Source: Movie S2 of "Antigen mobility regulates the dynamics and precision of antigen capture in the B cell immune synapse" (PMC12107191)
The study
The authors attach hapten antigens to DNA nanostructures, tether these to glass-supported planar lipid bilayers made of one of two lipids (DOPC or DPPC, same head group but different tails, so different membrane viscosity), and test how mouse primary naive B cells respond to and take up the antigen.

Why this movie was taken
It is part of the characterisation of the bilayers. No cells are described as part of this measurement. Fluorescently labelled antigen-DNA complexes are held on a DPPC bilayer by biotin-streptavidin links and imaged by TIRF microscopy for single-particle tracking. The bright spots on the dark background are the labelled complexes; the fluorophore used here is not named in the main text. A companion movie shows the same on DOPC. Single panel, 100 frames, 10 ms exposure with no gap between frames; the printed clock runs from 0 to 990 ms. Scale bar 10 µm.

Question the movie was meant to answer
How, if at all, do individual antigen-DNA complexes move on a DPPC bilayer over about one second?

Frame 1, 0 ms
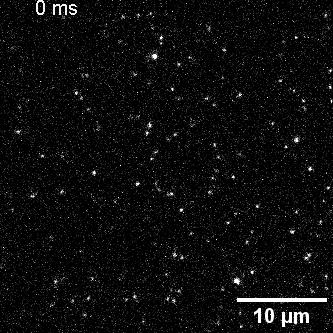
The system is a cell-free stand-in for an antigen-presenting membrane: a DPPC bilayer on glass carries hapten-bearing DNA nanostructures, each held by a biotin-streptavidin link. A complex anchored this way can move sideways only as its lipid anchor does, so its motion reports how freely the lipids slide past one another. DPPC's saturated tails pack tightly, and in other work pure DPPC is a gel below about 41 °C, whereas DOPC's kinked, unsaturated tails stay fluid. A B cell gathers antigen by binding it through its B cell receptors, clustering it and pulling on it. The membrane's resistance to sliding or lipid extraction could therefore shape capture, and this movie tests the sliding part with no cell present.

At time zero the complexes are sparsely scattered, roughly a hundred detectable spots across a field about 37 µm wide, mostly well enough separated to follow individually. Most are dim and near the diffraction limit, as expected for single complexes. A few are much brighter, probably several complexes together or one carrying more dye, and some lie in close pairs. Their compactness does not yet show immobility: even a lipid diffusing at 1 µm²/s would move only about 0.2 µm during a 10 ms exposure. Mobility must come from later frames.

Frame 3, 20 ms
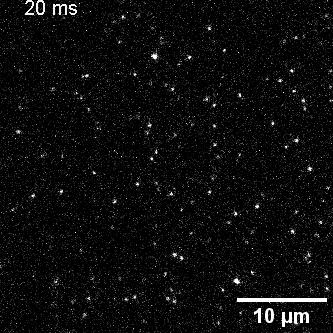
Most complexes stay where they are, so their lipid anchors are sliding very little on this time scale. The bright ones, the close pair low in the field and many dim ones hold position to within roughly 0.1 µm, close to what noise alone would give. A lipid diffusing freely at 1 µm²/s would have a root-mean-square displacement of nearly 0.3 µm in 20 ms, enough to see and to scramble pair spacings. Slow motion, below roughly 0.1 µm²/s, would still be hidden, so this is not yet proof of immobility. It fits tightly packed DPPC tails, though sticking to the glass could also hold complexes still.

What does change is brightness: several complexes fade, and others brighten or become detectable without leaving their sites. With so few photons per 10 ms, dye blinking and counting noise probably explain this better than complexes arriving, detaching or moving, although the frames cannot exclude an occasional arrival or loss.

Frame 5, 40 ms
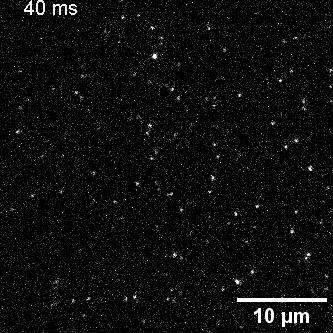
The complexes remain essentially locked in place, now through 40 ms. The brightest ones, the pair near the right side and many dim singles keep both position and mutual spacing to within about 0.1 µm. At 1 µm²/s, a freely diffusing anchor would have moved about 0.4 µm (root-mean-square) since time zero, so the ceiling on typical mobility drops to roughly 0.06 µm²/s. That still suits tightly packed DPPC tails, but contact with the glass would look the same.

Brightness again changes at fixed sites. One complex in the upper centre dims and partly recovers on the same spot, while another near the middle goes from barely detectable to clear and stays so. Recovery in place favours dye blinking and photon noise over detachment and replacement. Other complexes, including one right of the brightest upper one, fade without returning yet; dark states, bleaching or loss all remain possible for those.

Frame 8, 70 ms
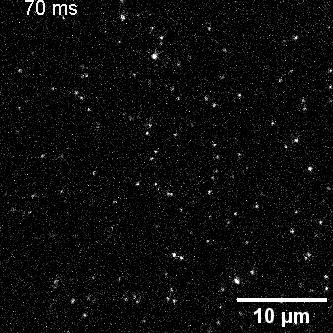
The complexes stay pinned through 70 ms, and their fixed spacing shows that neighbouring anchors are not sliding past one another. In the lower-centre pair, the partner that was dim has become clear, yet the two remain about 0.9 µm apart. Freely diffusing anchors at 1 µm²/s would each have moved about 0.5 µm (root-mean-square) since time zero. Holding to about 0.1 µm lowers the rough ceiling to 0.04 µm²/s, which suits gel-like DPPC, though sticking to the glass remains possible.

One complex right of centre could be mistaken for a hop: it dims sharply after 40 ms as a faint signal appears just under 1 µm away. A weak signal remains at the original site, however, so two complexes with fluctuating brightness are more likely than one that jumped. The bright complex near the left edge also nearly vanishes, while one near the top brightens in place. Blinking and photon noise still explain these best; an individual loss by bleaching or detachment cannot be excluded.

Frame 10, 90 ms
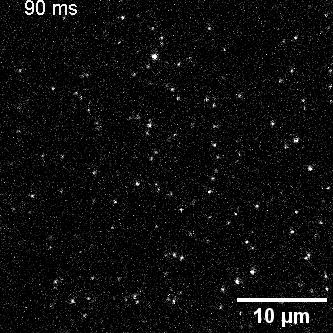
The complexes stay pinned through 90 ms, so the DPPC bilayer still shows no detectable sliding of their anchors. The lower-centre pair keeps its 0.9 µm spacing, although one partner dims at 80 ms and then recovers on the same spot. An anchor diffusing at 1 µm²/s would by now have moved about 0.6 µm (root-mean-square); holding to about 0.1 µm lowers the rough ceiling to 0.03 µm²/s.

One signal behaves differently. At 80 ms a compact, fairly bright spot appears between two bright complexes near the scale bar, about 1 µm from each, and it is gone by 90 ms while both neighbours hold position. A complex drifting freely in solution would probably smear during the exposure, so a fixed complex that blinked on, or one that touched down briefly, is more likely; one frame cannot separate these. The neighbour farther from the scale bar also brightens by 90 ms, without moving.

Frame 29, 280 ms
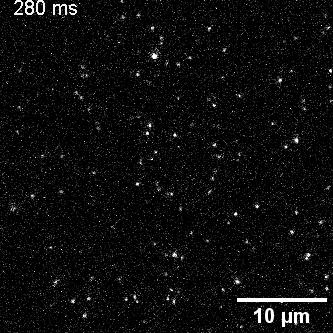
The complexes remain pinned after 280 ms, long enough for an anchor diffusing at 1 µm²/s to have moved about 1 µm (root-mean-square). The brightest complex, the pair at mid-right and most recognisable dim ones keep their positions to about 0.1 µm, lowering the rough ceiling on typical mobility to about 0.01 µm²/s. That is well below the 2 to 5 µm²/s reported for lipids in fluid DOPC bilayers (PMC11957375), so the DPPC probably behaves as a gel, although glass contact remains an alternative.

One complex in the upper centre is an exception. It keeps one site until 180 ms, and from 190 ms the signal sits about 0.3 µm away at similar brightness and stays there. The old site goes dark in the same 10 ms step that the new one lights up, so a single short hop fits better than two neighbours blinking, which would have to switch at the same instant.

Other complexes lose their signal. A bright one near the right edge drops to background in one step by 120 ms and stays absent, with no matching spot nearby; bleaching or detachment fits better than sliding. The complex that brightened near the scale bar at 90 ms weakens, flickers on the same site and is undetectable at 280 ms.

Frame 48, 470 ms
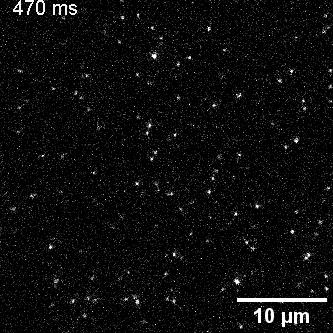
The DPPC bilayer still holds its antigen complexes in place, now nearly half a second in. The brightest complex, the mid-right pair and most recognisable singles sit within about 0.1 µm of their 280 ms sites. An anchor diffusing at 1 µm²/s would have moved about 1.4 µm (root-mean-square) since time zero, so the rough ceiling on typical mobility falls to about 0.005 µm²/s. Gel-packed tails probably explain this, but pinning to the glass could look the same; the DOPC companion movie would help separate them.

Complexes still change brightness where they stand. In the upper right, one dims while a neighbour about 1.7 µm away brightens, but both sites already had signal at 280 ms, so this is not a hop. A dim complex at lower left also brightens in place. The population shows no obvious net thinning, so bleaching and detachment have not removed most complexes.

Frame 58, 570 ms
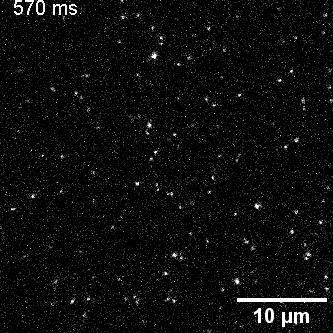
The DPPC bilayer kept its complexes pinned over this interval, so there is still no sign of general anchor sliding. The brightest complex, the mid-right pair and the close pairs near the centre hold their positions and spacing to about 0.1 µm, leaving the rough ceiling at about 0.004 µm²/s. The brighter complexes repeat to about 0.02 µm from frame to frame, so their true mobility is probably lower still.

One bright complex right of centre gives the clearest evidence for fluctuation in place: it dims strongly for a single frame at 520 ms, is back on the same site at 530 ms and is brighter at 570 ms than at 470 ms. Detachment followed by replacement within 10 ms at exactly that spot is unlikely. In the upper centre-right, a signal returns by 540 ms about 1 µm from a complex that stays put; that site was already occupied early in the movie, so blinking back on fits better than a fresh arrival. At lower left, one bright complex goes fully dark at 560 ms and is back at 570 ms, while another has weakened but stays detectable. Both behave like blinking dyes, not lost antigen.

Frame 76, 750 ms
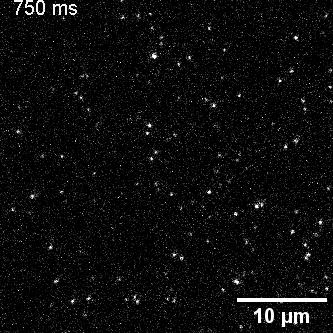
One complex now moves freely while its neighbours stay pinned. Near the top, right of centre, it becomes clear at 580 ms and wanders in steps of about 0.1 to 1 µm per 10 ms until 660 ms. It then stops, holding one site to within about 0.1 µm from 670 to 700 ms, and is gone by 710 ms. Blinking at fixed sites cannot easily draw such a path. It is probably a loosely held complex, touching down from solution or hopping along the surface; a small fluid patch or defect in the gel is also possible.

The rest of the population remains pinned through 750 ms, by which time an anchor diffusing at 1 µm²/s would have moved about 1.7 µm (root-mean-square). The brightest complex, the mid-right pair and most recognisable singles hold to about 0.1 µm, trimming their rough ceiling to about 0.003 µm²/s.

The bright complex right of centre now has a partner about 0.6 µm away, visible at 690 ms, absent at 700 ms and clear from 710 ms. The original stays put and the partner's site gave weak signal around 400 ms, so a second fixed complex blinking on is more likely than a new arrival. A lower-left complex, weak at 570 ms, is bright by 690 ms and still clear at 750 ms, again fluctuating in place.

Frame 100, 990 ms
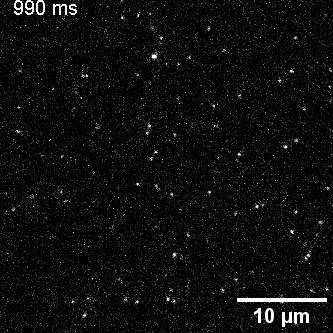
Most complexes end the one-second recording as they began, pinned to the DPPC bilayer. By 990 ms an anchor diffusing at 1 µm²/s would have moved about 2 µm (root-mean-square), yet the typical complex lies within about 0.02 µm of its starting site, putting its diffusion below about 0.001 µm²/s.

The exception is in the upper right, where a signal reappears at 770 ms near where the wandering complex vanished. It moves, rests from 800 to 840 ms, jumps about 1.6 µm by 860 ms, rests again from 890 to 920 and 950 to 970 ms, and is gone at 990 ms. It vanishes for a frame during the larger moves. Alternating rests and long jumps resemble a complex that lets go and rebinds after a brief excursion into solution, as seen for weakly bound proteins on other bilayers (PMC4671060), although patchy fluidity could look similar. The gaps leave open that more than one complex took part.

One dim complex below centre ends about 0.3 µm from its 750 ms site, but signal switches back and forth between the two positions, which favours two close neighbours. Several lower-left complexes stay undetectable from 900 ms, probably bleached, dark or lost. The bright complex above the scale bar falls to weak, recurring signal about 0.2 µm from its centre, suggesting fewer emitting dyes.

Gel-packed lipids probably cause the general immobility, though glass contact remains possible. A B cell could then not rely on antigen drifting together, but resistance to extraction was not tested here.

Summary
The DPPC bilayer holds almost all of its hapten-bearing DNA complexes still for the whole second. A biotin-streptavidin link ties each complex to the membrane, so it should slide only as its lipid anchor slides. Across 109 sites visible early and late, the median shift over about 800 ms is roughly 0.015 µm, whereas an anchor diffusing at 1 µm²/s would move nearly 2 µm (root-mean-square). In other work pure DPPC is a gel below about 41 °C, so tightly packed saturated tails are the probable cause.

There is one clear exception. In the upper right a mobile complex appears at 580 ms and is seen on and off until 980 ms, ranging over about 3 µm. It alternates between rests of about 30 to 50 ms and jumps of up to 1.6 µm.

Emission also changes at fixed sites. One bright complex near the right edge is lost in a single step by 120 ms. The complex above the scale bar dims briefly at 790 ms, then falls within about 30 ms of 840 ms to weak, recurring signal. About 13 of 125 well-populated sites go dark for good. Blinking and bleaching explain most of this; some detachment remains possible.

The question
Most individual complexes do not move detectably on DPPC over one second. Displacement of the bright ones does not grow with time from 10 ms to 0.9 s, so typical diffusion is below about 0.001 µm²/s, limited by localisation noise. Only about 3% of detections lie away from persistent sites, and the only sustained moving tracks belong to the one mobile region. In the DOPC companion movie, treated the same way, about 60% lie away from persistent sites and dozens of complexes wander, so the link itself permits motion when the lipids are fluid. Some spots also stay fixed on DOPC, so sticking to the glass happens but is unlikely to explain the whole DPPC population, unless DPPC sticks more. The answer is partial for dim complexes, whose intermittent signal could hide short shifts. Bleaching recovery of a labelled lipid would test the bilayer directly.

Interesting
1. The mobile complex rests like a pinned one, then jumps. It may be weakly bound and hop through solution, as reported for membrane-binding C2 domains (PMC4671060), or cross a more fluid patch; a few fast lipids are also reported in gel DPPC (PMC11957375). That it moves is very sure; the mechanism is low confidence, and the gaps allow more than one complex. Washing out unbound complexes and warming through the DPPC transition would help.

2. In the upper centre one complex keeps its site until 180 ms and from 190 ms sits about 0.3 µm away for the rest of the movie, at similar brightness. The switch within one frame favours a single hop, perhaps along a packing defect, over two neighbours blinking in turn. Moderately sure. Brighter, photostable labels would test it.

3. Complexes can go dark and return in place: one at lower left falls to background at 560, 600 and 700 ms and returns each time, before it is lost from 810 ms. The remnant above the scale bar lies about 0.2 µm from the original centre, so two or more complexes may sit there unresolved. With this dye, signal loss alone would be weak evidence of antigen extraction by a cell. Fairly sure. Counting bleaching steps and varying laser power would test it.

